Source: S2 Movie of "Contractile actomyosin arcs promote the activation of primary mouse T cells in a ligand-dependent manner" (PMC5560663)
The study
The authors use primary CD8+ T cells from OT1 transgenic mice, whose T cell receptors all recognise the same ovalbumin peptide. They place the cells on activating surfaces carrying a strong ligand (OVA peptide, SIINFEKL) or a weak ligand (G4 peptide, SIIGFEKL), and use super-resolution microscopy to study actin and myosin 2 at the contact face, the immunological synapse.

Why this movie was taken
It is the live-cell view of the weak-ligand condition; a companion movie shows the strong ligand. One live OT1 T cell sits on glass coated with G4:H-2Kb and the co-stimulatory protein CD80. GFP-F-Tractin reports F-actin (pseudocoloured red); Halo-tagged myosin 2A, labelled with a Halo dye, is pseudocoloured green. Imaging is TIRF-SIM, which shows the cell face next to the glass. Three panels, apparently: left, merge; middle, F-actin in grey; right, myosin 2A in grey. The printed clock runs 00:00 to 03:00 (3 min). The caption says 15 frames per min, but 37 frames over 3 min suggests about 5 s per frame. No scale bar is visible.

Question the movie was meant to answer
How are F-actin and myosin 2A arranged at the contact face of a T cell on the weak ligand, and how do they behave over time?

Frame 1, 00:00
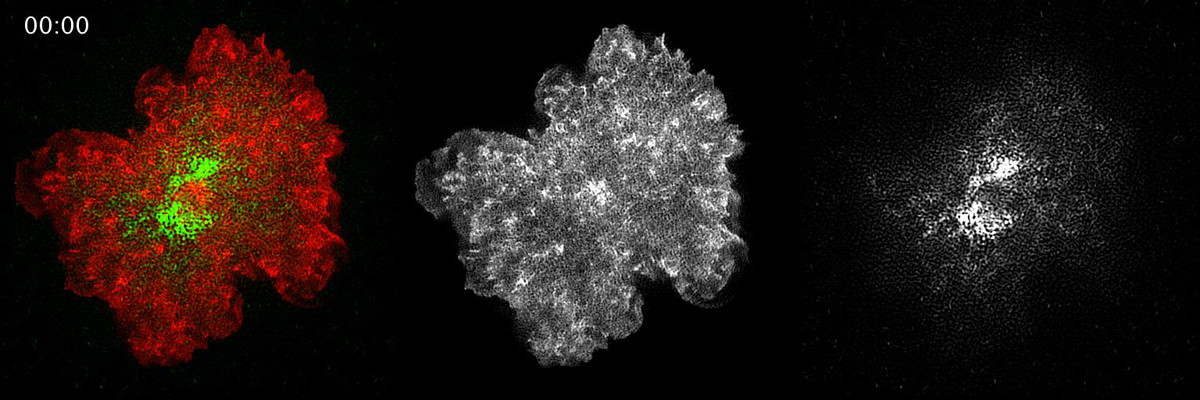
A CD8+ T cell is pressing itself onto glass that mimics an antigen-presenting cell: its receptors meet the weak G4 peptide on H-2Kb, while CD80 engages CD28 for co-stimulation. In well-organised synapses described in other work, Arp2/3 builds branched actin at the outer edge, formins make linear filaments that become concentric arcs inside it, and myosin 2A bipolar filaments contract those arcs. Inward actin flow and contraction carry receptor microclusters toward an actin-poor centre. The experiment asks how much of that architecture a weak ligand can support.

This cell has already spread, so the ligand and CD80 are enough to drive protrusion, but it has spread unevenly, into several ruffled lobes separated by deep clefts. F-actin fills the contact as a meshwork with scattered bright foci and short ridges; I see no continuous ring of arcs, and the centre holds a bright actin patch instead of a clearing. Some of the finest mesh may come from SIM reconstruction. Myosin 2A is concentrated in two clumps beside that central patch, with only faint puncta farther out, so it is not arranged as a contractile ring. Weak signalling probably underlies this disorder, though one frame cannot exclude a transitional stage or show flow.

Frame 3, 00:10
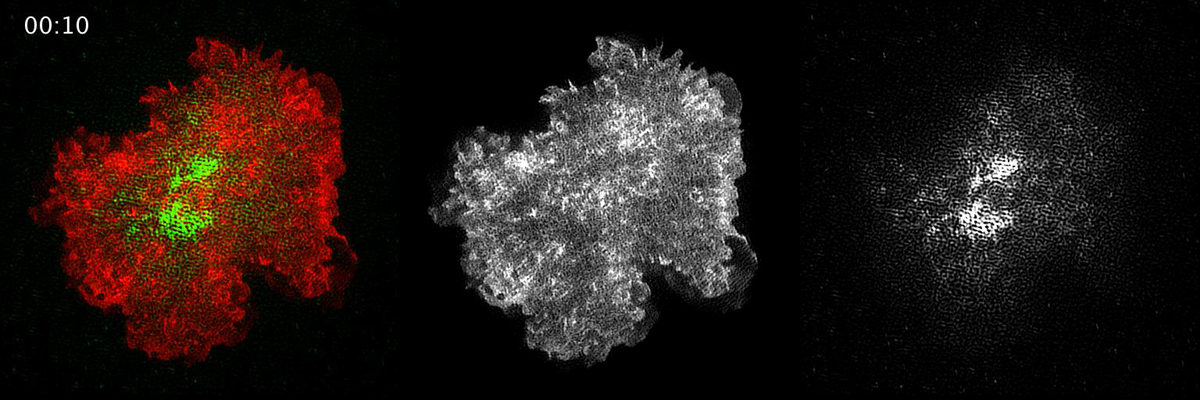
The cell keeps remodelling its edge, but each lobe acts on its own: some advance while others pull back within the same ten seconds. The lobe on the left and the small one at the upper left lose their smooth, rounded fronts and withdraw to ragged margins with short spikes, probably actin bundles left as the sheet between them retracts or lifts out of the TIRF field. Meanwhile the upper-right shoulder pushes out a thin, smooth lamella in front of an actin-dense base, and the lobe beside the lower-right cleft also extends a thin sheet. Fast branched-actin assembly probably drives these protrusions.

Deeper in, the compact central actin patch breaks into scattered foci while a broader patch gathers above it, so the central patch was a passing accumulation. Local assembly or clustering of existing filaments could each explain this. Myosin 2A stays in the same two clumps, with no obvious recruitment to the retracting lobes, so nothing here ties those retractions to local myosin contraction.

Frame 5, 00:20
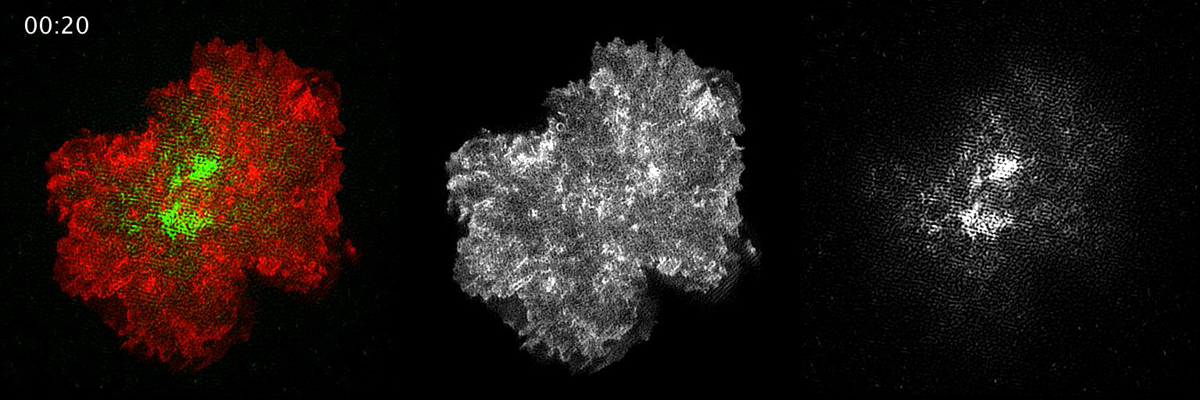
The protrusions that advanced earlier are short-lived: the cell is cycling its edge rather than building on its gains. The thin sheet beside the lower-right cleft loses most of its F-actin within about five seconds, leaving a faint film and a small actin-bright tuft, and the upper-right shoulder's smooth lamella becomes ragged. Weak adhesion probably lets such sheets fold back or lift away, and TIRF cannot separate lifting from disassembly. New thin sheets appear along both flanks of the bottom lobe, and actin-rich edge fills part of the lower-right cleft, so the capacity to protrude remains but shifts position.

Inside, the broad actin patch above the centre breaks into scattered foci, while one compact focus nearby brightens, which looks like local turnover. Beneath this flicker the outer meshwork also creeps inward, by less than one percent of the cell's width in ten seconds, so slow retrograde flow is present; polymerisation at the edge probably pushes it, since no arcs are visible. A central clearing is still absent. Myosin 2A keeps its two clumps, although the lower one starts to dim, and neither follows the edge cycles.

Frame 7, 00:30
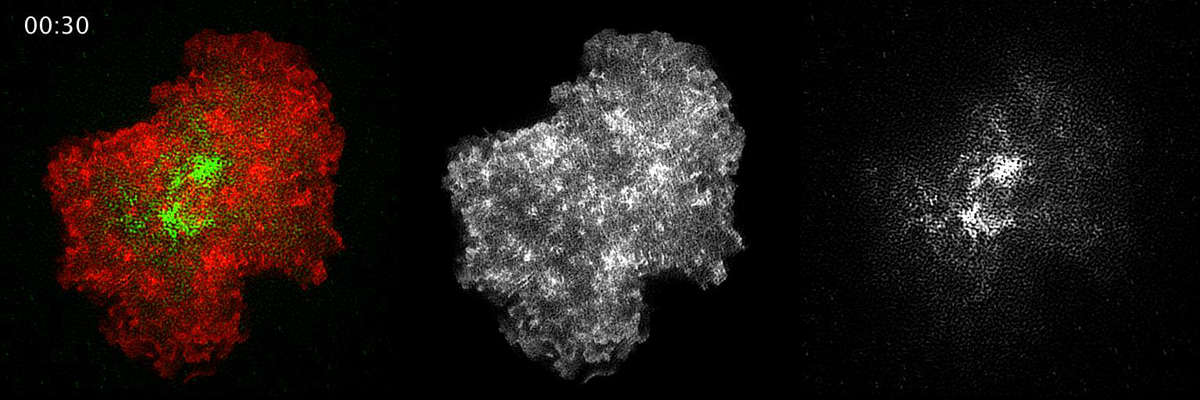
The cell shifts its spreading toward the upper lobe while withdrawing around the lower-right cleft, so the edge cycles continue out of phase. The upper lobe's ragged, spiky margin becomes a smoother, rounded sheet within about five seconds, and it remains extended five seconds later, probably through renewed Arp2/3-driven assembly. Meanwhile the lower-right lobe loses about a fifth of its contact area, the thin sheet on the cleft side of the bottom lobe narrows away, and the actin-rich edge in the cleft pulls back, leaving short bars perpendicular to the margin. These could be residual bundles or folds, although fine striping in this reconstruction makes their structure uncertain. A dim sheet persists on the bottom lobe's other flank.

F-actin also accumulates where the left and upper lobes meet, then partly disperses. The compact focus right of centre barely moves for ten seconds, and a patch gathers again above the centre, so these accumulations fit local turnover even though the outer meshwork keeps creeping slowly inward. Myosin 2A keeps its two clumps; the lower becomes dimmer and more irregular, with puncta still beside it, but no myosin builds up at the retreating cleft.

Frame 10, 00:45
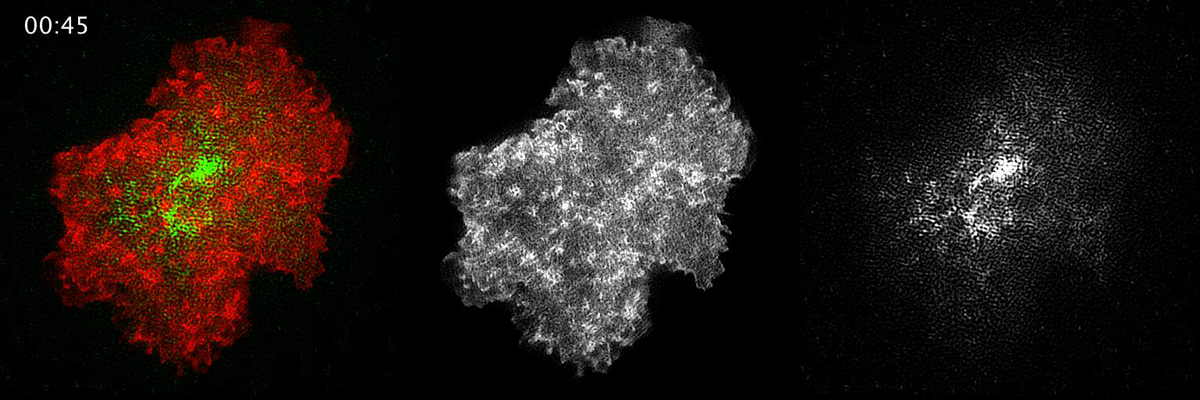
The cell keeps trading one protrusion for another. Its right flank pushes out a thin, smooth sheet that persists to 00:45, while the margin just below pulls back, leaving short spikes. A thin sheet also appears at the lower left by 00:40, and a faint one extends from the top of the upper lobe as the bottom lobe's outer edge recedes. Such opposite behaviour in neighbouring stretches suggests local control of actin assembly and adhesion rather than a cell-wide contraction.

In the interior, the patch above the centre disperses within five seconds, while star-shaped foci sharpen in the upper lobe, again favouring local turnover. In other T cells, compact F-actin foci are built by WASP and Arp2/3 at receptor microclusters without needing myosin (PMC4355629), so these could be similar sites, though no receptor is labelled here. A tiny actin ring where the left and upper lobes meet, already there at 00:00, still holds the same spot; it may surround a membrane invagination, a vesicle or a particle stuck to the glass, but F-Tractin alone cannot tell.

Myosin 2A's lower clump now loosens into puncta, having lost over a quarter of its intensity since 00:10, while the upper stays compact. Filament disassembly, spreading or lifting from the TIRF field could explain this; no contractile arcs form.

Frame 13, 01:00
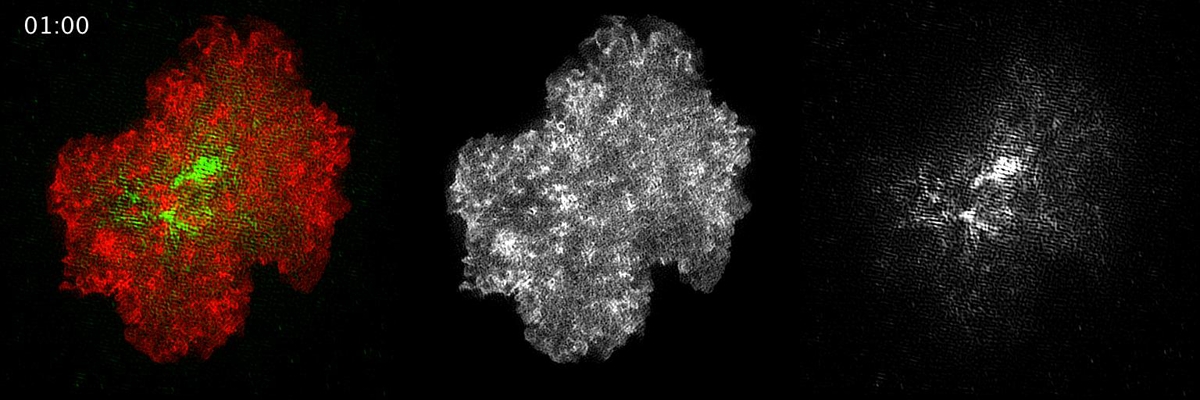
The cell now consolidates one protrusion instead of losing it. The faint sheet above the upper lobe widens by 00:50, gains a neighbour, and by 01:00 is filled with F-actin and curved ridges. Branched actin probably thickens the sheet while integrin or receptor contacts hold it down, although the ridges could also be ruffles folding back. My "short-lived" description therefore does not fit every protrusion. Elsewhere the edge still cycles: the right flank turns spiky and then rounds out, the lower-left sheet withdraws to a ragged margin, and the bottom and lower-right lobes refill their edges smoothly.

F-actin foci right of centre disperse around 00:50 to 01:00 as a dense patch builds inside the lower-left margin. The small actin ring has now kept exactly the same place for a full minute while the outer meshwork continues to creep inward, so it is probably held by the membrane or the glass rather than carried with the actin.

Myosin 2A keeps both clumps; the lower one stays patchy without vanishing. The new myosin streaks at 01:00 resemble reconstruction striping, so they are not convincing evidence of arcs.

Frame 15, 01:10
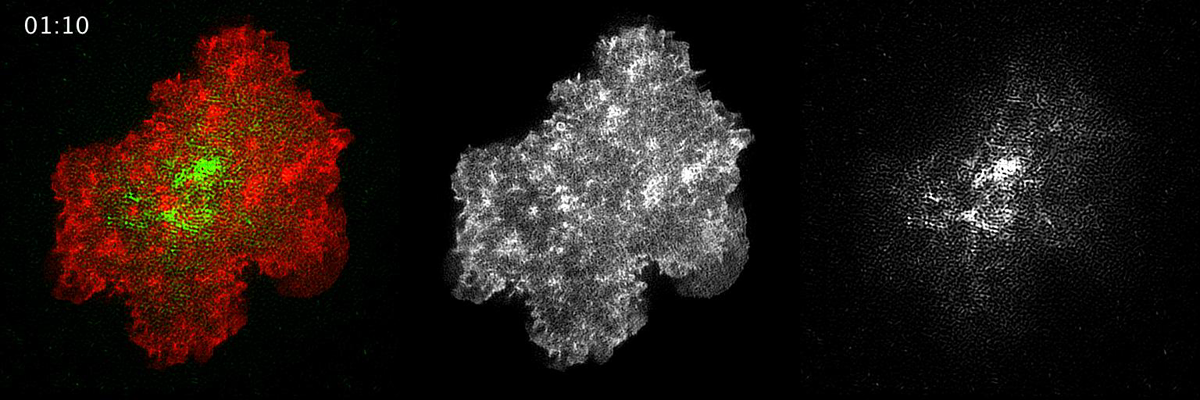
The cell moves its main protrusion to the lower-right lobe, where a smooth, F-actin-poor sheet broadens in both five-second steps ahead of a denser base, probably driven by branched-actin assembly. The upper lobe meanwhile loses much of its recent gain: by 01:05 its upper-left margin has withdrawn to spikes, and only part of the edge fills in by 01:10. My "consolidates" reading was therefore premature. The bottom lobe also becomes ragged, and a rounded sheet at the lower left lasts only about five seconds before breaking up.

Right of centre, F-actin begins to gather at 01:05 and forms two dense patches by 01:10. Myosin 2A does not gather there, so local assembly or crosslinking seems more likely than contraction. The small actin ring is indistinct at 01:05 but clear again at nearly the same site, consistent with an anchored structure briefly obscured or a site that re-forms.

Myosin 2A keeps its two clumps; the outlying streaks lose their order by 01:05, supporting a reconstruction artefact.

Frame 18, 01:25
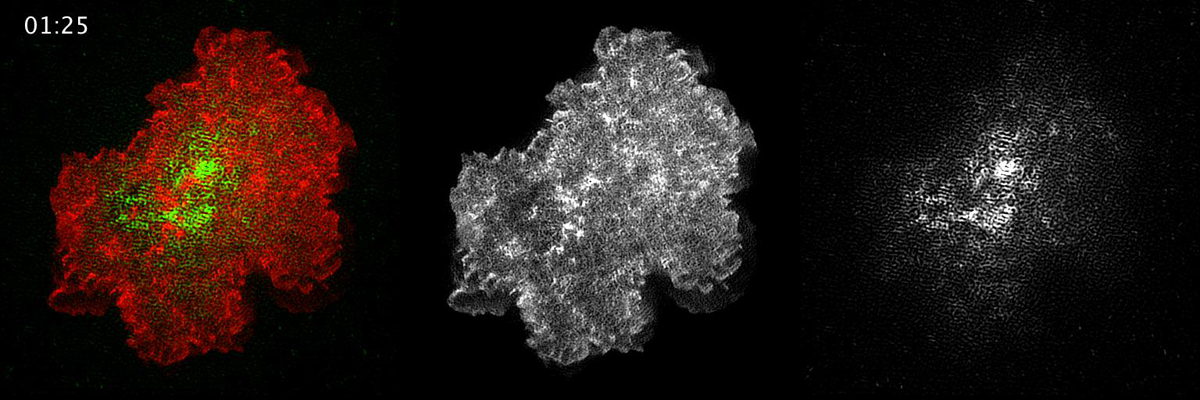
The cell cannot hold its newest protrusion. The lower-right sheet spreads into a broad crescent by 01:15, is still broad but dimmer at 01:20, and by 01:25 remains only as a faint film along the side of the lobe facing the cleft, leaving short actin-rich spikes along its old base. The sheet is probably losing adhesion and lifting from the TIRF field, or its actin is disassembling. Over the same interval, a new actin-poor sheet forms at the lower left by 01:15, ahead of a dense, looped base, and still has a thin rim at 01:25, so protrusion and loss remain local.

Inside, the outer of the two dense patches right of centre disperses by 01:20, while the inner one persists as a weaker, compact patch. F-actin foci also gather into an irregular chain near the centre. The foci lie in the gap between the myosin 2A clumps, which become more closely linked along one side. Myosin could be drawing actin together here, but local assembly would look similar, and neither forms an arc.

The small actin ring blurs at 01:20 and reappears at the same site, strengthening the case for an anchored structure or a preferred assembly site.

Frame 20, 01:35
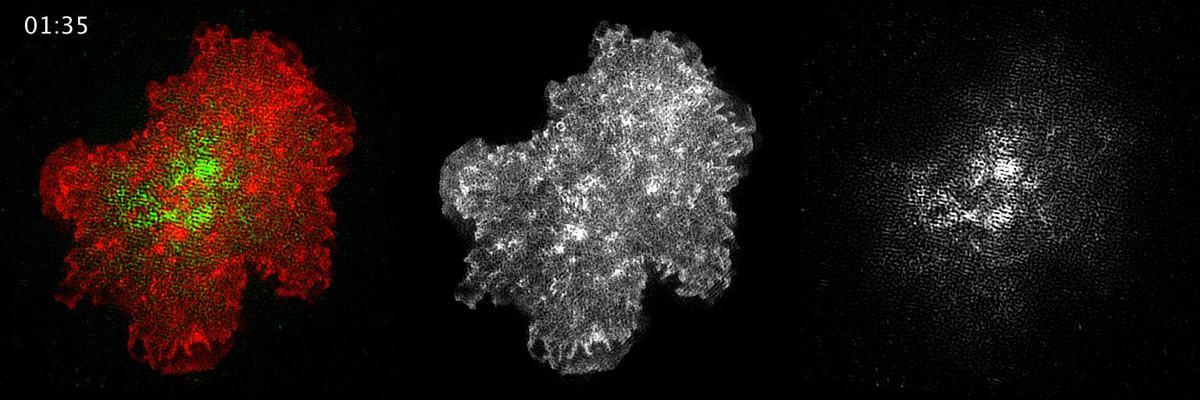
The cell again renews its edge in one place while losing it in another. The left lobe advances as a smooth, rounded sheet over both five-second steps, probably driven by branched-actin assembly. Just below it, the lower-left sheet lasts until 01:30, then breaks into a ragged margin by 01:35, and the faint remnant of the lower-right sheet is mostly gone by then too. The bottom lobe has by then gained a thin sheet in front of finger-like F-actin ridges, which could be bundles rooting the new protrusion or folds left by an earlier edge. The right flank goes from smooth to spiky.

Centrally, the F-actin chain condenses into a compact patch. It lies just outside the strip of myosin 2A joining the two clumps, while weaker foci remain in the gap. Myosin keeps this linked arrangement without obvious tightening, so local actin assembly or crosslinking now seems at least as likely as myosin drawing actin together. The small actin ring stays sharp and fixed throughout, further supporting an anchored structure; arcs and a cleared centre remain absent.

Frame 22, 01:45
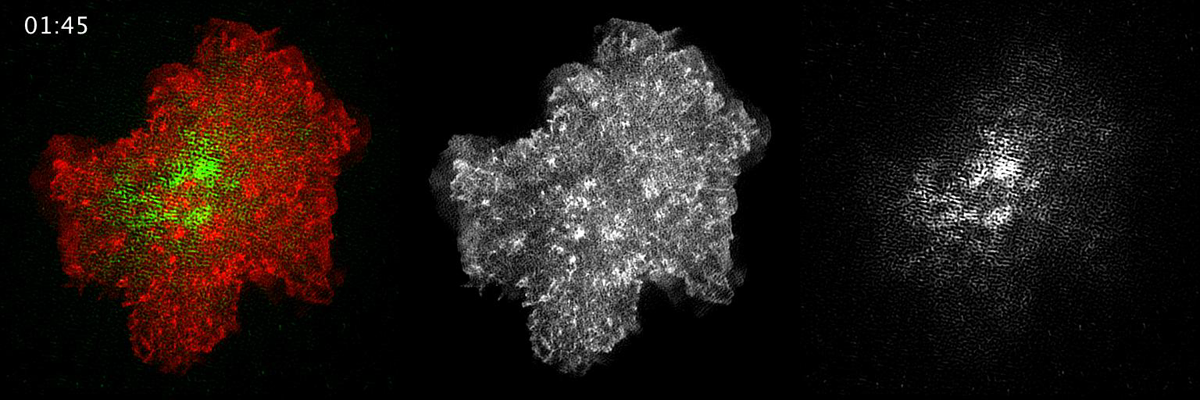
The cell now extends several stretches of its edge at once, while the bottom lobe retracts. The left lobe's thin sheet widens by 01:40 and reaches further by 01:45 even as its F-actin thins, and the upper-right shoulder pushes outward in both steps. By 01:45 thin sheets also border the upper lobe, and the spiky right flank and lower-left margin have become smoother. Branched-actin assembly probably drives this, though sheets settling back onto the glass would look similar. The lower-right lobe's sheet peaks at 01:40, then thins. The bottom lobe loses its sheet, and its finger-like ridges disappear with it, so they did not serve as lasting roots.

Centrally, the compact actin patch shrinks to a smaller focus at the same site as new foci appear beside it, and the patch right of centre loosens in place, again favouring local turnover of these accumulations. Myosin 2A keeps its linked clumps, without following the advancing edges. The small actin ring is distorted at 01:40 and unrecognisable at 01:45, so it may not be permanently anchored.

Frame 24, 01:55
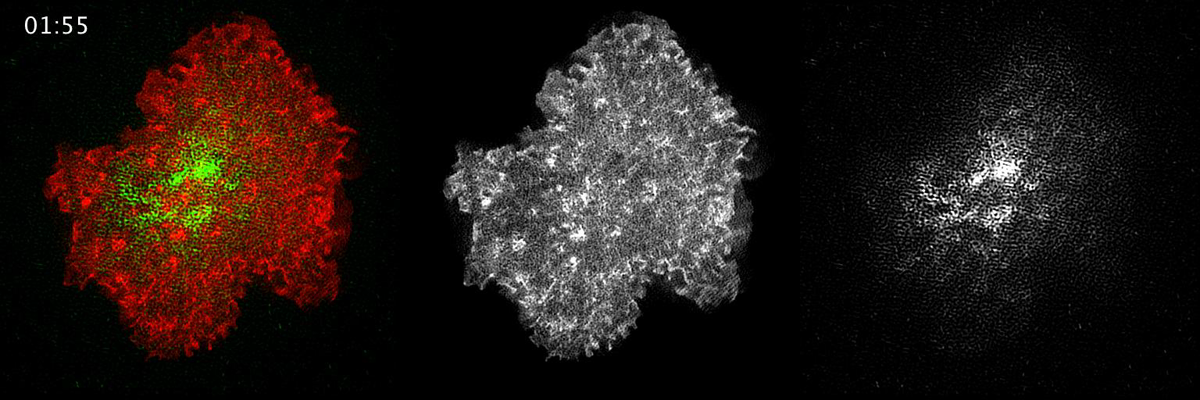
The cell now draws in its left lobe while its bottom lobe broadens sideways and the tip keeps withdrawing. The left lobe's thin sheet is largely gone by 01:55, leaving a small actin-dense knob. By 01:50 an actin-rich bulge forms in the notch between the bottom lobe and the lower-left margin, and by 01:55 F-actin has filled much of the notch, so the contact loses part of a cleft. Local branched-actin assembly probably drives the advance, perhaps reusing membrane freed at the tip. The lobe's opposite flank becomes scalloped.

Elsewhere the edge still cycles. The thin sheets at the upper-right shoulder and right flank stand out at 01:50, then fade by 01:55, leaving short spikes and ridges at their base. The top of the upper lobe goes the other way, from ragged to a smooth sheet.

Centrally, one compact F-actin focus holds its place while its neighbour and the patch right of centre disperse to small foci, so the actin there turns over in place, while the outer meshwork still creeps slowly inward. Myosin 2A keeps its linked clumps, not following the widening lobe. The small actin ring has not clearly returned; arcs are still absent.

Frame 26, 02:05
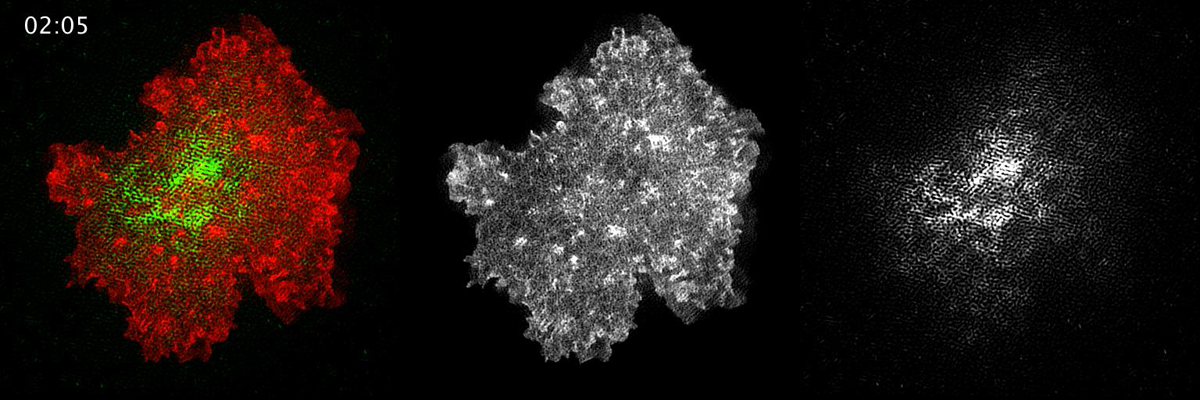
The cell reinforces its lower-right lobe with F-actin while letting go of the upper lobe's newest sheet. At 01:55 the lower-right lobe is a thin sheet beyond a bright ridge; by 02:00 it extends at its outer corner, and by 02:05 it contains dense patches and short ridges as the cleft narrows. Branched-actin assembly probably thickens the sheet, though ruffling or closer contact with the glass could also contribute. The upper lobe's sheet widens at 02:00, then fades to a looped, ragged edge as its left side draws in. The upper-right shoulder rounds outward, and the lower-left margin becomes spikier.

Inside, the previously stable compact focus dwindles as its neighbour brightens in place. A second patch builds above and right of centre, also with little displacement, so these accumulations seem to be assembled locally within a meshwork that otherwise creeps slowly inward. A small round actin structure returns at exactly the earlier ring's site, now close to the margin between the left and upper lobes, so something at that spot favours its assembly or anchors it.

Myosin 2A's lower clump and the gap between the clumps brighten again, so the two merge into a broader patch. Striping makes any filament alignment unreliable.

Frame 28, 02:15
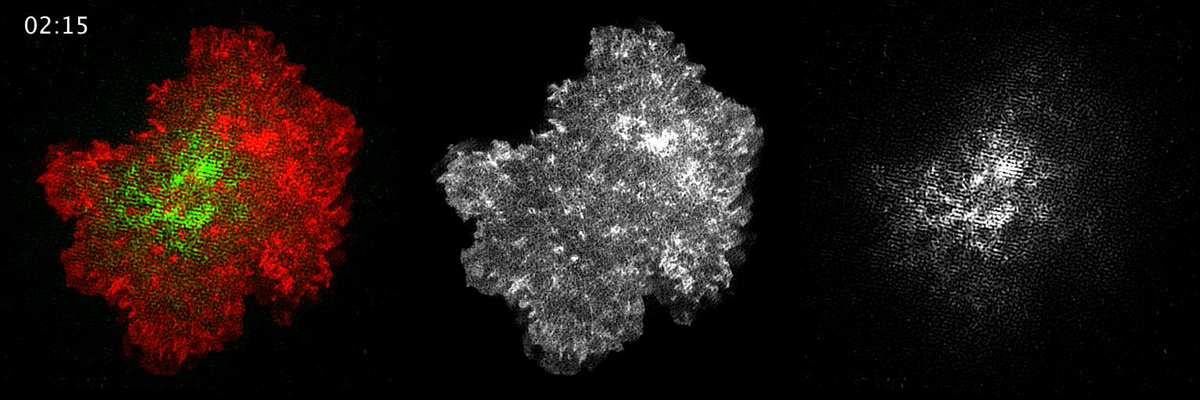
The cell builds up F-actin in a broken band inside its right half while its bottom lobe advances. The patch above and right of centre enlarges in place by 02:10, then joins a neighbour, and another patch thickens toward the right flank by 02:15. Inward creep of the meshwork slows to about a third of its recent speed on that side as the band forms, so actin could be piling up where flow stalls, or the dense patches could themselves resist being carried. Local assembly or crosslinking probably contributes, since myosin 2A stays in its linked clumps to one side. The band is patchy rather than an arc.

The lower-right lobe gathers F-actin at its base as its outer sheet fades, so the reinforcement I described did not hold that edge down. Ridges drawn back or new assembly could each give this dense base. The bottom lobe goes from ragged to smooth and extends a thin sheet at its tip by 02:15, reversing its earlier retraction. The upper-right shoulder turns spiky, then rounds out again, and the lower-left margin also smooths.

The small ring between the left and upper lobes persists at 02:10 but gives way to short bars at 02:15.

